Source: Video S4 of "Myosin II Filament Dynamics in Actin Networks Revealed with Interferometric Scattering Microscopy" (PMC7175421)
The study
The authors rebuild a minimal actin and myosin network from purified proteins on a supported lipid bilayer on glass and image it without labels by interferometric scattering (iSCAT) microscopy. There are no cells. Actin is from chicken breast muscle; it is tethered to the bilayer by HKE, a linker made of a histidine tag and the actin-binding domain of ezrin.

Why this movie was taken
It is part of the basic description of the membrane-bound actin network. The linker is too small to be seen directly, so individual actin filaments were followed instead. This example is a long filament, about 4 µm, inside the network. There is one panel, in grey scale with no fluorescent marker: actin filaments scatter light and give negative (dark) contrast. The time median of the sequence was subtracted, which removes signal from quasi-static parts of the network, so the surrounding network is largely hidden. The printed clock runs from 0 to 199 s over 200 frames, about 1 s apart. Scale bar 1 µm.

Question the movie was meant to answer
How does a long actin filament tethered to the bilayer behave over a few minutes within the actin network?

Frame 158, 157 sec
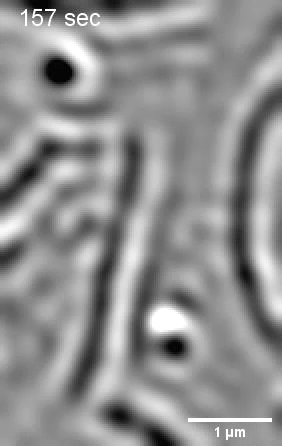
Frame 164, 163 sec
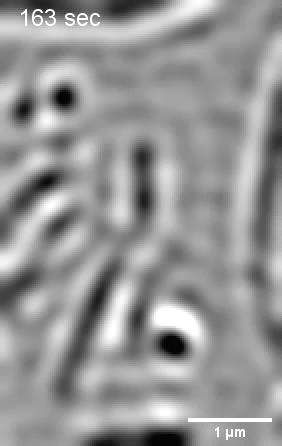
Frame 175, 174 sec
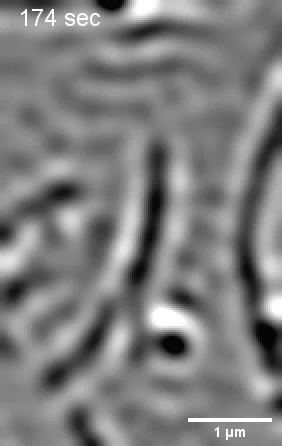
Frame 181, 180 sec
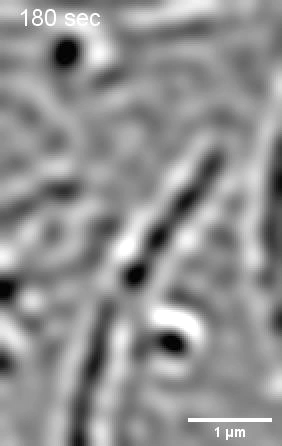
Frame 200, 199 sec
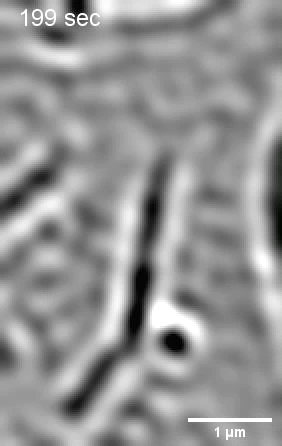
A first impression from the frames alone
Long filament seems to gain about 0.6 µm by joining the filament below, then loses it. In the sheets, the dark contour at 180, 181 and 187 s runs unbroken from the upper tip to the lower edge of the field, tracing to roughly 3.7 to 3.9 µm or more. At 193 and 199 s it is about 3.0 to 3.3 µm with a distinct lower end. This disagrees with the last note, which assumed 3.1 to 3.3 µm from 183 s, and so weakens the sliding measured from the lower tip there. A similar in-line continuation appears at 0 s and 138 s. Overlap of two filaments is the simplest reading. Repeated end-to-end alignment, however, is also the geometry needed for transient association or annealing, and the joined length is close to the roughly 4 µm stated for this filament.

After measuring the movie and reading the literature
Two actin filaments briefly line up, then part
In four of 200 frames, forming two brief contacts, the tip of a roughly 3.2 µm actin filament lies so close in line with a neighbour's tip that the microscope shows one longer line, but both times the two come apart again within a few seconds and the filament keeps its own length.

The followed actin filament lies on a fluid bilayer, its lower tip wandering near the tip of a neighbour that enters from the lower edge. The question was whether the two join at 180 to 187 s.

What cannot be tested comes first. Two-colour actin and the raw faster recording are not available, and each contact offers a single 1-s step, so common motion and exact touching remain open.

What is seen: contrast bridges the tips in four of the eight frames claimed, 181, 182, 187 and 188. Frames 183, 184 and 186 show separate tips, 185 is intermediate, and from 189 the tips lie side by side. That is two short contacts, and both came apart. The contour is not unbroken: in 181 and 182 the deepest break lies inside the filament. The apparent extra 0.6 µm is the part of the neighbour that fits in the crop.

Without hand selection, the filament's own length averages 3.14 to 3.24 µm before and 3.13 to 3.20 after, with scatter of 0.09 to 0.21; between contacts it reads slightly longer, 3.30 to 3.36 in three of four frames. No lasting gain is seen.

Overlap is only weakly indicated. All four bridged frames have peak ratios above the median of other frames, but only 182 (1.81) exceeds their maximum of 1.61. The landing control in Video S2 rises from about 75 to 135 grey levels, as Fig. S1 F plots. A short overlap in 182 is allowed. A simple model shows that tips 0.1 to 0.15 µm apart keep roughly 0.2 to 0.6 of full contrast, so a small gap would do as well. Notches near the expected tip prove nothing, since chance gives them 65% of the time.

The useful control is that continuity is common here. Bridging occurs in 18 of 200 frames, never more than three in a row, and in eight of these the line turns by 48 to 60 degrees, too sharply to be likely for one filament. At the event itself the turn is 11 to 32 degrees, which does not separate the readings.

Table S1 adds the chemistry: capping protein at 0.75 nM, no myosin. I infer that most barbed ends were capped, and nothing known in the mix would break a joined filament. Annealing is well established elsewhere but is below 1% likely here.

The source reports this filament's confined motion and not the contacts. It says 4 µm where I measure about 3.2; the cause is unknown. An ordinary resolution effect, worth a caution when tracing tips.

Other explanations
1. Annealing followed by breakage: below 1%. For: in-line geometry; no plain doubling in 187 and 188. Against: two joinings and two breakages near one place in about 8 s, own length retained; capping protein in the mix and no myosin to break filaments.
2. Overlap of 0.2 µm or more: about 3%. For: all four bridged frames are above the median peak ratio and 182 (1.81) exceeds all 24 others. Against: the model predicts 1.7 to 2 times and the landing control rises from about 75 to 135 grey levels, with display clipping; 181, 187 and 188 do not reach this.
3. Weak non-covalent end contact for one or two seconds: about 3%. Each contact offers one 1-s step, so common motion cannot be tested.
4. Median subtraction alone: below 1%. It may explain the uneven contrast along filaments, but the neighbour is seen separately in adjacent frames.

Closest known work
Nearest: PMC7175421 (source, opened): same filament, its confinement, and overlap contrast; it does not describe these tip contacts.
PMC9252579 (opened, passages): states that end-to-end annealing of actin is well established in vitro, also on crowded surfaces, citing Sept 1999, Andrianantoandro 2001 and Popp 2007 (not opened by me). Differs: real joining.
PMC3545444 (opened, passages): membrane-bound actin stays intact without myosin filaments and breaks with them at low ATP. Same kind of system; no tip joining.
PMC7616522 (opened, passages): protocol for membrane-tethered actin; nothing on joining returned.
Left as new: only a caution about tracing tips in this movie.

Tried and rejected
The notch at the expected tip: dropped, since chance gives it 65% of the time. Peak ratios from unequal windows: replaced by matched windows. Hand-selected lengths: four frames (175, 179, 185, 189) had been left out; at half-maximum they gave 2.78, 2.88, none and 2.64, so the selection mattered; the six-setting rerun recovers 3.1 to 3.2 for 175 and 189 at most settings, while 179 stays short at 2.9. Row positions as a test of independent motion: one step per contact decides nothing. First script failed on an import. The 0.35 bridging threshold is a choice; frame 193 passes weakly (0.40) but by eye shows two parts, and frame 1 is noisy.

